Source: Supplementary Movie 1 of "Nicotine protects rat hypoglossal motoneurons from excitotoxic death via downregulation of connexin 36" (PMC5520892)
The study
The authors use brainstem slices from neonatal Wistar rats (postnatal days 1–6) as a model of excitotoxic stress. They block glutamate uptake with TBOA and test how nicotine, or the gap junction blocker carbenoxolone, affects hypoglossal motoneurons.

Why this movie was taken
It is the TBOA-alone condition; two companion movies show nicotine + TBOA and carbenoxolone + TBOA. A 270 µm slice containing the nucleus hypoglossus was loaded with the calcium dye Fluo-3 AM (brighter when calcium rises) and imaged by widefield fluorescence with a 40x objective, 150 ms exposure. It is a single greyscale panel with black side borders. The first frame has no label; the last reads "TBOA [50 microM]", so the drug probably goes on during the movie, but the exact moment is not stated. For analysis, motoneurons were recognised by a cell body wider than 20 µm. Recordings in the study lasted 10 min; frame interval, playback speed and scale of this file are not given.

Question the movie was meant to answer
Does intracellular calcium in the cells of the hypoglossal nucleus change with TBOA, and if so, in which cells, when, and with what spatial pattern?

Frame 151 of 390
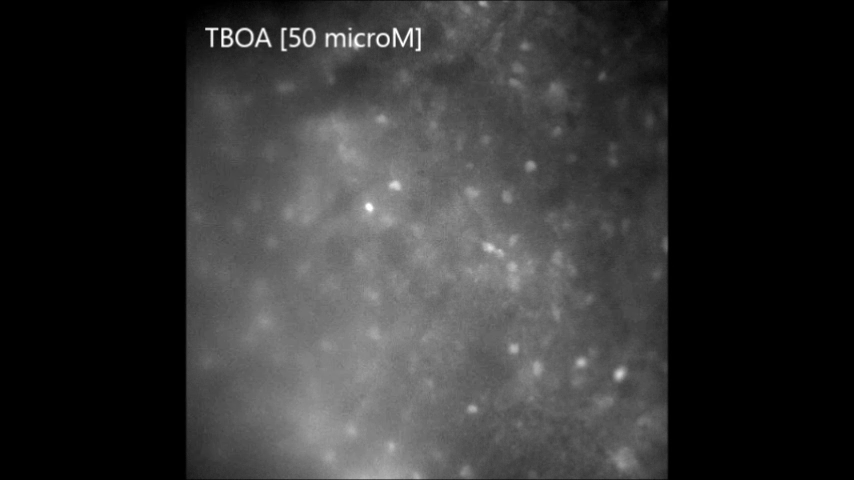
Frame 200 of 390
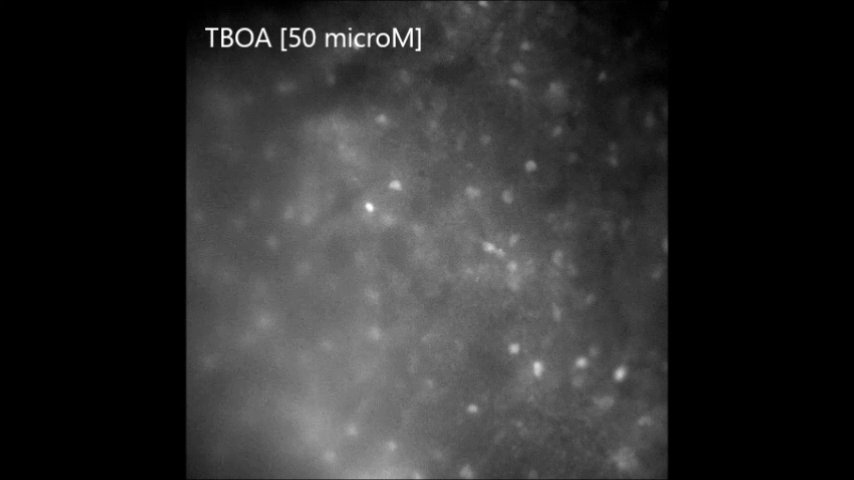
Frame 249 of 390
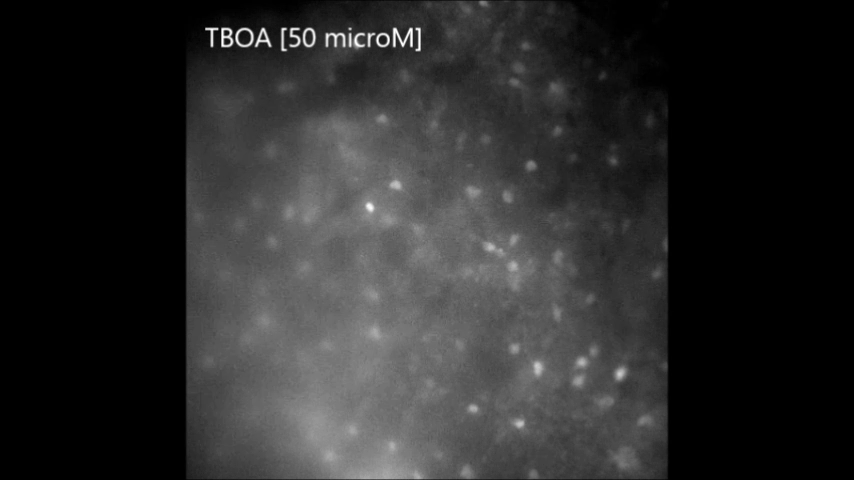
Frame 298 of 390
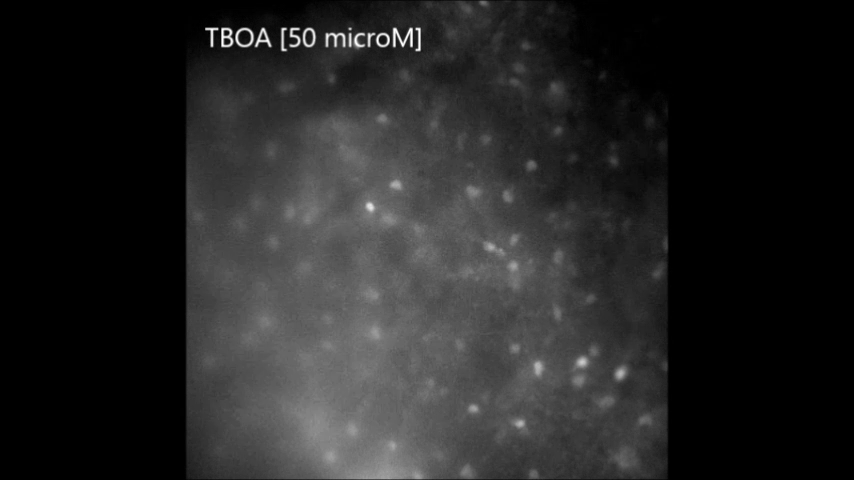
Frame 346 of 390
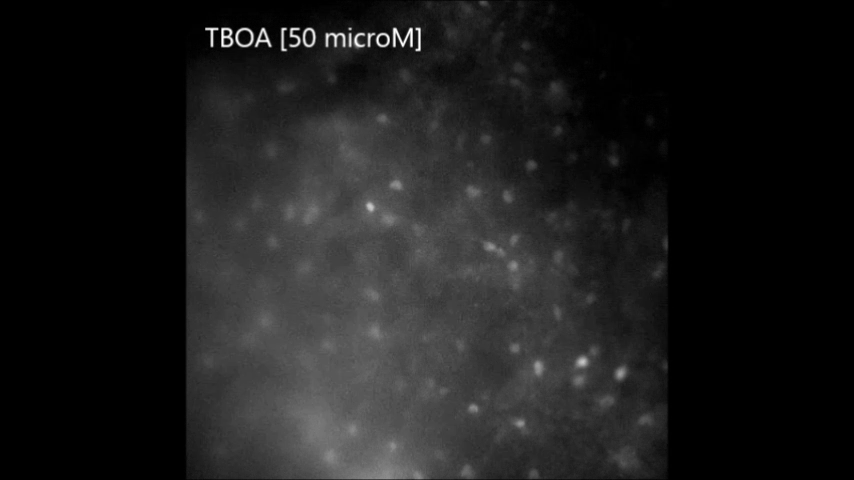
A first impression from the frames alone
Delayed, tissue-wide recruitment of compact cells without a shared beat. Seen: for about 170 frames after the TBOA label, only single small somata rise and recover. From about frame 195 the rate of new rises is roughly five times higher (about 30 between frames 200 and 249), in cells far apart, with weak shared timing and no clear front. Known: astrocytic transporters normally limit glutamate, and glia and neurons raise calcium through glutamate receptors. Inference: a slow tissue variable such as glutamate, ATP or potassium may cross a threshold everywhere, with each cell's own stores and channels setting its timing. This differs from electrically synchronised motoneuron bursting and suggests that compact cells, probably glia or interneurons, form a separate responding population. My notes report no comparable surge in the nicotine and carbenoxolone movies, but those are single, dimmer or noisier slices.

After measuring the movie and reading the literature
Small cells light up late under TBOA
In one brainstem slice, small cells flashed with calcium about five times more often from roughly 170 frames after a glutamate-uptake blocker was labelled as added; this was not seen in a nicotine-treated slice, and neither the cause nor the cell type was tested.

The main limits come first. There is one TBOA-alone slice, no vehicle slice and no cell marker, so neither the cause of this event nor the identity of the cells can be tested in these files.

What is seen is solid for that slice. Of 283 candidate spots, 59 show a calcium rise. In the first 170 frames after the TBOA label there are 28 rises in 22 cells. In the next 70 frames there are 58 rises in 41 cells, 31 of them rising for the first time: a fivefold jump in rate. Cell-free points give one event in the whole movie. The clustering exceeds shuffled cells, drift is about a pixel, and detection worsens with time instead of improving. Dividing by the fading haze does create false late events, but the surge does not need that measure.

Some of the first description fails. Responders are not rarer in the haze. There is no sharp front, but lower cells tend to start earlier; this order depends on the frames chosen and on local brightness, and over all 59 cells it is not significant once brightness is included (p=0.20).

Aligned to its own TBOA label, the nicotine movie shows no rise (4.6 against 6.5 events per 20 frames). The carbenoxolone movie is too dim then to tell.

The cells look small, about 6 um at half height using the bar of Figure 1b, while stained motoneurons in Figures 3 and 6 are some 20-25 um across. Calcium dyes of this type favour glia, and blocking uptake in neonatal mouse medulla makes 22 of 25 identified astrocytes respond with bursts on slow waves. Astrocytes are therefore a fair guess, at about 0.5, with small neurons close behind. That nicotine plus TBOA lacks the surge counts against a simple uptake-block effect, unless nicotine acts on it.

The paper holds part of this. Figure 2b shows first transients of cell pairs mostly within 100 s and further apart with distance. Here only 52% of pairs fall within 100 s, and the distance effect inside the surge disappears once the overall gradient is removed. A shared gradient is thus a possible alternative to coupling, not a demonstrated one. What remains new is the delayed, clustered timing in hypoglossal tissue, in one slice: a new case of a known kind, of modest interest.

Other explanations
1) Gap-junction-coupled motoneurons, the authors' reading, or small neurons. For: Figure 2b distance-latency correlation; reduction of events by nicotine and carbenoxolone in 5 slices each. Against: profile size; after removing the plane gradient, no distance-latency relation remains here (rho 0.26 to 0.03, p=0.32), though 37 cells cannot exclude local coupling. 0.35 for neurons of any kind.
2) Drug arrival or diffusion sets the delay and order, whichever cell responds. For: gradient. Against: gradient depends on window and brightness; flow direction unknown. 0.4, not exclusive.
3) Spontaneous activity, light exposure or slice run-down. For: no vehicle movie, continuous fading. Against: nicotine movie of equal length has no late surge. 0.25.
4) Focus drift, fading or normalisation. Against: grey-level counts, flat cell-free points, about 1 px drift, injected events. Axial focus was not measured directly. 0.04.

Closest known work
PMC3198395 (opened, passages): nearest. TFB-TBOA in neonatal mouse preBotzinger slices evokes calcium signals in 22 of 25 identified astrocytes, not locked to neurons. Same: uptake block, AM dye, neonatal medulla, similar waveform. Differs: nucleus, species, blocker, identified cells. Left as new: only the delayed clustered timing in hypoglossal tissue, in one slice.
PMC5520892 (opened): source, pairwise latencies.
PMC11727817 (opened, passages): preferential glial loading by AM dye.
PMC12858143 (opened, passages): only a subset of NTS astrocytes raises calcium to glutamate.
Six searches. Earlier TBOA papers from the same laboratory did not come up and were not read, so the delay may be reported there.

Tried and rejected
Ratio-to-haze counting: inflated by fading. First onset script failed, replaced by a check. Sharp wavefront: rejected. Fewer responders in haze: rejected. Shared beat: marginal. My first draft used the 92% latency figure as evidence that this is the paper's Figure 2b; withdrawn, because it is mostly a window effect. It also stated that the gradient persists with brightness; narrowed, because that holds in four of six windows at p<0.05 and not over all cells or in the reported window 195-265 (p=0.11).

